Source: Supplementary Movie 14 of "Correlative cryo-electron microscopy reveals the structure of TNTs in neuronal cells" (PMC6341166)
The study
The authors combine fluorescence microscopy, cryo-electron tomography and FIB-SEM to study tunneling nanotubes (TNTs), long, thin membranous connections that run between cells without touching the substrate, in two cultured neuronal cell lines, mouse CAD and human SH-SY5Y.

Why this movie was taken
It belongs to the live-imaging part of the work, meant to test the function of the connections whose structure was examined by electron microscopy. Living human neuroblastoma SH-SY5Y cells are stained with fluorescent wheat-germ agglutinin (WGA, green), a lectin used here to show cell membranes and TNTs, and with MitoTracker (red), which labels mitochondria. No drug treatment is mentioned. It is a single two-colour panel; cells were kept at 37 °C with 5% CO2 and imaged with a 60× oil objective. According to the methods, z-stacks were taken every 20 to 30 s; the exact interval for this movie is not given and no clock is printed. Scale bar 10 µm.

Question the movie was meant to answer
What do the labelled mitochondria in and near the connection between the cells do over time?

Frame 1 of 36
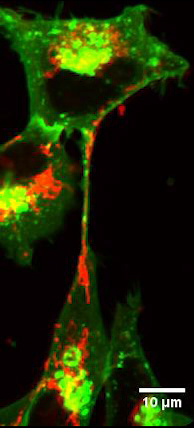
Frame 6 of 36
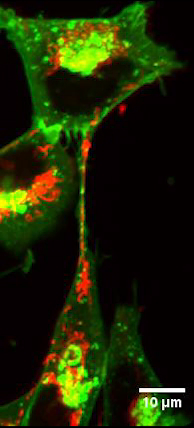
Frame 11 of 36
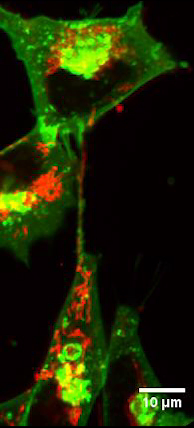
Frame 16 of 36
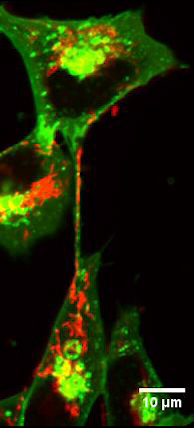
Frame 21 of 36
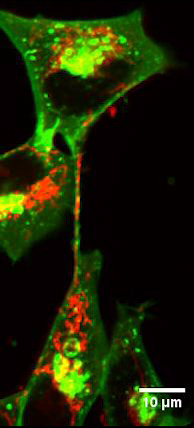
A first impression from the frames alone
All clearly tracked cargo moves one way, both vesicles and mitochondria. Seen: WGA-positive puncta and mitochondrial pieces that can be followed move from the upper toward the lower cell, and none clearly returns. Established knowledge: organelle traffic in neurites is commonly bidirectional with reversals. Inference: the one-way traffic could reflect uniformly oriented tracks with one dominant motor, a tension- or pressure-driven flow toward the lower cell, or retrieval of a neurite's own contents by dynein. Vesicles slightly outpacing mitochondria fits motors or drag-dependent transport better than rigid bulk movement. The sample is one bridge and few particles.

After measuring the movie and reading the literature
Mitochondria and vesicles travel the bridge one way
In both live movies (2 of 2 thin bridges between cultured nerve-like cells), mitochondria and small membrane vesicles creep in one direction, but the footage cannot tell whether a cell is receiving its neighbour's mitochondria or pulling back the contents of its own extension.

What drives the traffic, and which cell owns the bridge, cannot be tested here: there is no cytoskeletal marker, no drug and no donor-only label. What can be counted is direction. In 2 of 2 live bridges, mitochondria and WGA-positive vesicles show net one-way motion.

In Movie 14 four frames are repeats. In the remaining 32 time points kymographs show downward streaks in both channels. The directional index lies beyond shuffled frames for both cargoes and flips when time is reversed. Green linking found eight tracks down and one up, the latter at the chance rate. Several results are weaker: red in the first half alone falls inside the shuffled range, single frame pairs point upward in 4 of 31 red and 6 of 31 green cases, and automatic linking of red did not beat shuffle. One moderate upward vesicle would be missed, and fast runs are invisible at 20 s.

Vesicles average 5.7 px per frame and mitochondria 3.9, about 0.06 and 0.04 µm/s, a difference that survives bootstrap. It is an average: the best-resolved mitochondrion, 4.5 px per step, nearly matches late vesicles at 4.8. Fully rigid carriage is disfavoured, not excluded.

Movie 13 repeats the direction result in another bridge and the opposite image direction. Mitochondria pause near a branched lower end, then leave until the shaft is empty; green puncta go the same way.

The authors report one-way mitochondria and call it transfer (Fig. 6h; Supplementary Fig. 5n). What remains is the vesicle result and a junction detail: in 21 of 32 time points the upper cell's nearest mitochondrion stays parked while the shaft's column recedes from it. With the tapering lower cell, that suggests a process drawing its contents home. Against it, a red strand appears in the upper cone in the last ten time points, crossing was judged by eye, and in Movie 13 earlier entry from the lower cell is possible.

Published rates do not settle it. Neurite microtubule flow is slower at 0.53 µm/min; nanotube mitochondria elsewhere move at 17-28 nm/s, one-way or both ways, and SH-SY5Y-microglia bridges can carry two cargoes in opposite directions.

I rate the observation confirmed and its cause undecided, with retrieval (42%) barely ahead of transfer (38%). The finding is mostly a modest extension of a reported one.

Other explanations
1. Authors' reading, transfer from the upper cell through an open nanotube, about 38%. For: direction, late red strand at the upper cone, lower-cell red sum rising 345,792 to 466,313 and upper soma falling 511,266 to 459,510. Against: no crossing seen in 21 of 32 time points; sums are affected by drift, shape change and saturation; both cells carry the same dye; no open end shown for this bridge.
2. Retrograde flow or traction of the whole cytoskeleton or membrane with cargo in tow, about 15%. For: slow, coherent motion; the bright WGA cone advances downward late; the large mitochondrion moves nearly as fast as late vesicles. Against: mean speeds differ. Side-bump kymographs were inconclusive.
3. Pressure-driven cytosolic flow, about 4%. Drag on mitochondria could explain their lag. Against: neighbouring mitochondria in Movie 13 pause and separate at different speeds.
4. Artefact, about 1%. Duplicates removed; global shift at most about 7 px over the movie; the same code gives the opposite direction in Movie 13.

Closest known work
PMC6341166 (source, opened): nearest; same movie, unidirectional mitochondria, 0.05 µm/s in Movie 13. Left as new: WGA puncta go the same way and are faster on average, and the junction detail.
PMC9635824 (opened): dynein-driven retrograde microtubule flow in young neurites, 0.53 µm/min; also inward, but slower, and microtubules were measured.
PMC11011538 (opened): B-lymphoma TNTs, uni- and bidirectional mitochondria at 28 nm/s with kinesin and myosin VI involved; different cells.
PMC5833423 (opened): cardiac nanotubes, 17.5 nm/s, microtubule/KIF5B-dependent, one-way under hypoxia.
PMC10195781 (opened): SH-SY5Y-microglia TNTs; mitochondria and alpha-synuclein in opposite directions in the same tube.
PMC11365985 (queried; nothing found on direction or speed). PMC7896009, PMC5413347, PMC5362504 (listing only).

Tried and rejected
Single-pair shifts: too noisy (upward in 4 of 31 red, 6 of 31 green), so averages and bootstrap were used. Automatic red linking: failed to beat shuffle (1 track against 0.87), since mitochondria are long and saturated. Side-bump kymographs to test membrane translation: inconclusive. Regional red sums as proof of transfer: rejected for drift, shape change and saturation. WGA brightness to decide who owns the shaft: unusable, since the upper cone changes brightness late. My earlier wording that the speed difference excludes rigid carriage was narrowed, because the one well-tracked mitochondrion nearly matches late vesicles.

